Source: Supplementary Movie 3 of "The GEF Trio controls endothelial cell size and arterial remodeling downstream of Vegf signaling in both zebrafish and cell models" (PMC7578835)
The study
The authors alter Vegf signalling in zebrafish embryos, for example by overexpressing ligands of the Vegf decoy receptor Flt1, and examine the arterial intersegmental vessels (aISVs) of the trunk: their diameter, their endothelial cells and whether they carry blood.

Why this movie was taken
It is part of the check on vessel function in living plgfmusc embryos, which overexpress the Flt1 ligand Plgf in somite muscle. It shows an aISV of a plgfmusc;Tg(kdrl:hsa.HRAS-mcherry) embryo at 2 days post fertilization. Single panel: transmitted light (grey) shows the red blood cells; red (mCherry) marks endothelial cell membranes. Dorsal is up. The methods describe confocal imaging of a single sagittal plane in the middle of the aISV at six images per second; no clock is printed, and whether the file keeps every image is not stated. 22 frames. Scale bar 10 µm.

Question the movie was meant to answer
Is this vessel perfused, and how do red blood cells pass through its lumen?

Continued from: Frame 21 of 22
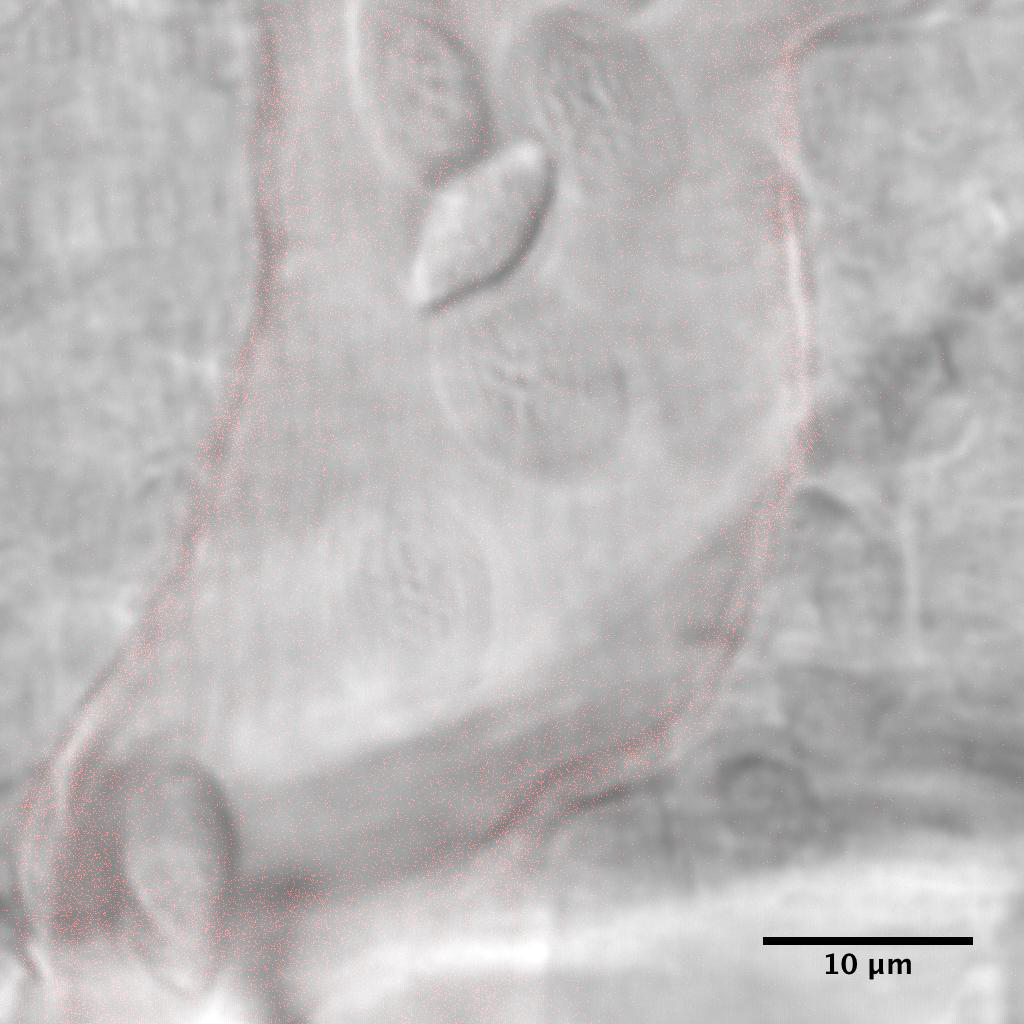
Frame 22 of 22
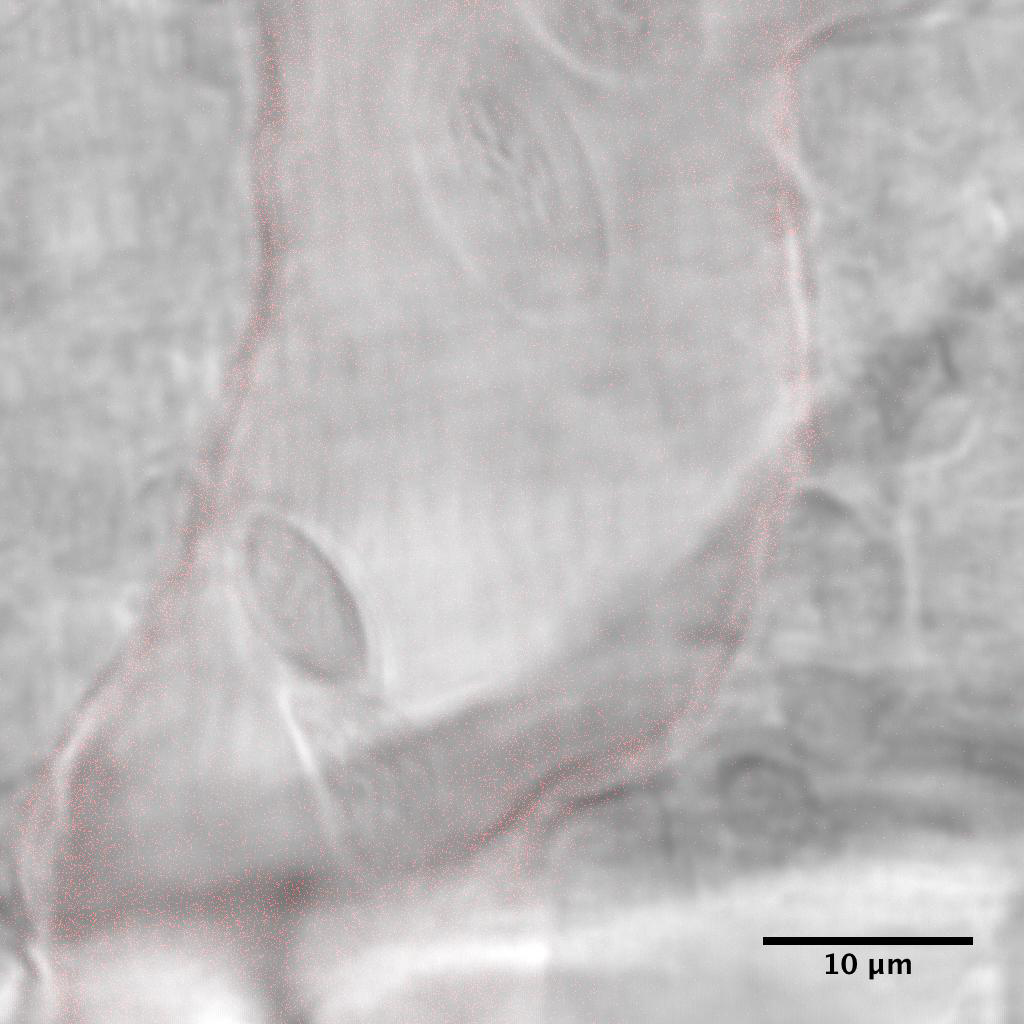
The vessel is still perfused as the movie ends, with the dense cluster washed out dorsally and only a few red cells left in plasma. The two faint, broad cells most likely rose about 19-21 µm, one to the dorsal exit and one just behind it, while the bend cell travelled about 15 µm obliquely into the lumen (roughly 115-125 and 90 µm/s if every image was kept). The bend cell remains nearest the endothelium, so wall drag could explain its lag, but its entry around the bend could too. Another pale cell follows it, so supply continues.

Across these frames, red cells repeatedly arrive in clusters and move dorsally, often abreast and turning freely, without jamming or evident squeezing by the unchanged walls. This aISV is therefore perfused and conducts blood through an unusually wide lumen. The uneven steps fit heartbeat-driven flow, but sampling is too sparse to prove it. Enlargement through Plgf freeing Vegfa is plausible, but one vessel without a control cannot show that.

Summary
Endothelial cells form an aISV that conducts blood dorsally from the aorta. Here somite muscle overexpresses Plgf, which should occupy Flt1 and leave more Vegfa for Kdrl. The 22 frames cover about 3.5 s if all six images per second were kept.

From frame 1 the endothelium encloses a lumen about 25 µm wide dorsally; published wild-type ISV lumens at this age average about 6–10 µm (PMC10721208, PMC9251365). By frame 2 (about 0.2 s) every red cell has moved, and by frame 6 (about 0.8 s) a recognisable group has risen together. Plasma repeatedly carries clusters in from the ventral bend and out dorsally, with the mid-vessel most crowded around frames 4, 8, 13–14, 17 and 20 and sparser between them. Most matched cells rose 12–23 µm per image, roughly 70–135 µm/s, with tentative steps up to 30 µm. The three- to four-image spacing of crowding would fit a heartbeat, but over so few beats it cannot be told from chance. The endothelial walls stayed in place to within about 1 µm, and flow continued through frame 22.

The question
Yes, this aISV is perfused, and the movie answers that clearly. Red cells change position while the walls stay fixed (frames 1–2), and groups keeping their arrangement rise together (frames 5–6, 13–14, 17–18). Direction is well supported as dorsal. Exact speeds are less secure: the cells look alike, the frame interval is assumed, and scanning a moving cell line by line could shift each value by perhaps a third.

Red cells pass in loose clusters, often two or three abreast and partly overlapping in depth, at varied tilts. Many have plasma on both sides (frames 13, 20); in frames 5 and 17 the outermost cell passes within about 1 µm of one wall but has open lumen opposite. No jamming or evident squeezing by the wall appears. Whether Plgf enlarged the vessel is not answered: this is one vessel, without a control.

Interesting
1. The endothelium may experience low shear. At about 100 µm/s in a 25 µm round tube, wall shear rate would be only about 30 per second. Published peak red cell speeds in wild-type aISVs at this age are about 0.8–1 mm/s in 9–10 µm lumens (PMC9251365), although the fastest phases here could be missed. This could affect flow-sensed remodelling. Confidence is low to moderate; faster imaging of tracer particles in plgfmusc and control aISVs, plus a klf2a reporter, would test it.

2. Red cells arrive in clusters separated by plasma. Heartbeat pulses, or how cells divide at the aortic branch, could cause this. In the paper's wider trunk movie of a plgfmusc embryo, red cells enter an aISV in bursts that follow aortic pulses, though some pulses bring few cells, so both may act. Imaging the branch and heart together at over 100 images per second, then slowing the heart, would separate these.

3. Some red cells have crescent, teardrop or straight-edged outlines facing a neighbour, away from the wall; the crescent in frame 17 kept its form for another step. In that trunk movie, two touching cells, one a teardrop, keep their shapes for several images while rising abreast. This favours real bending or a stable tilt over scan distortion. Confidence is moderate that the shapes are not scan artefacts, low that contact causes them; fast light-sheet imaging of gata1-labelled red cells would show their true shape.

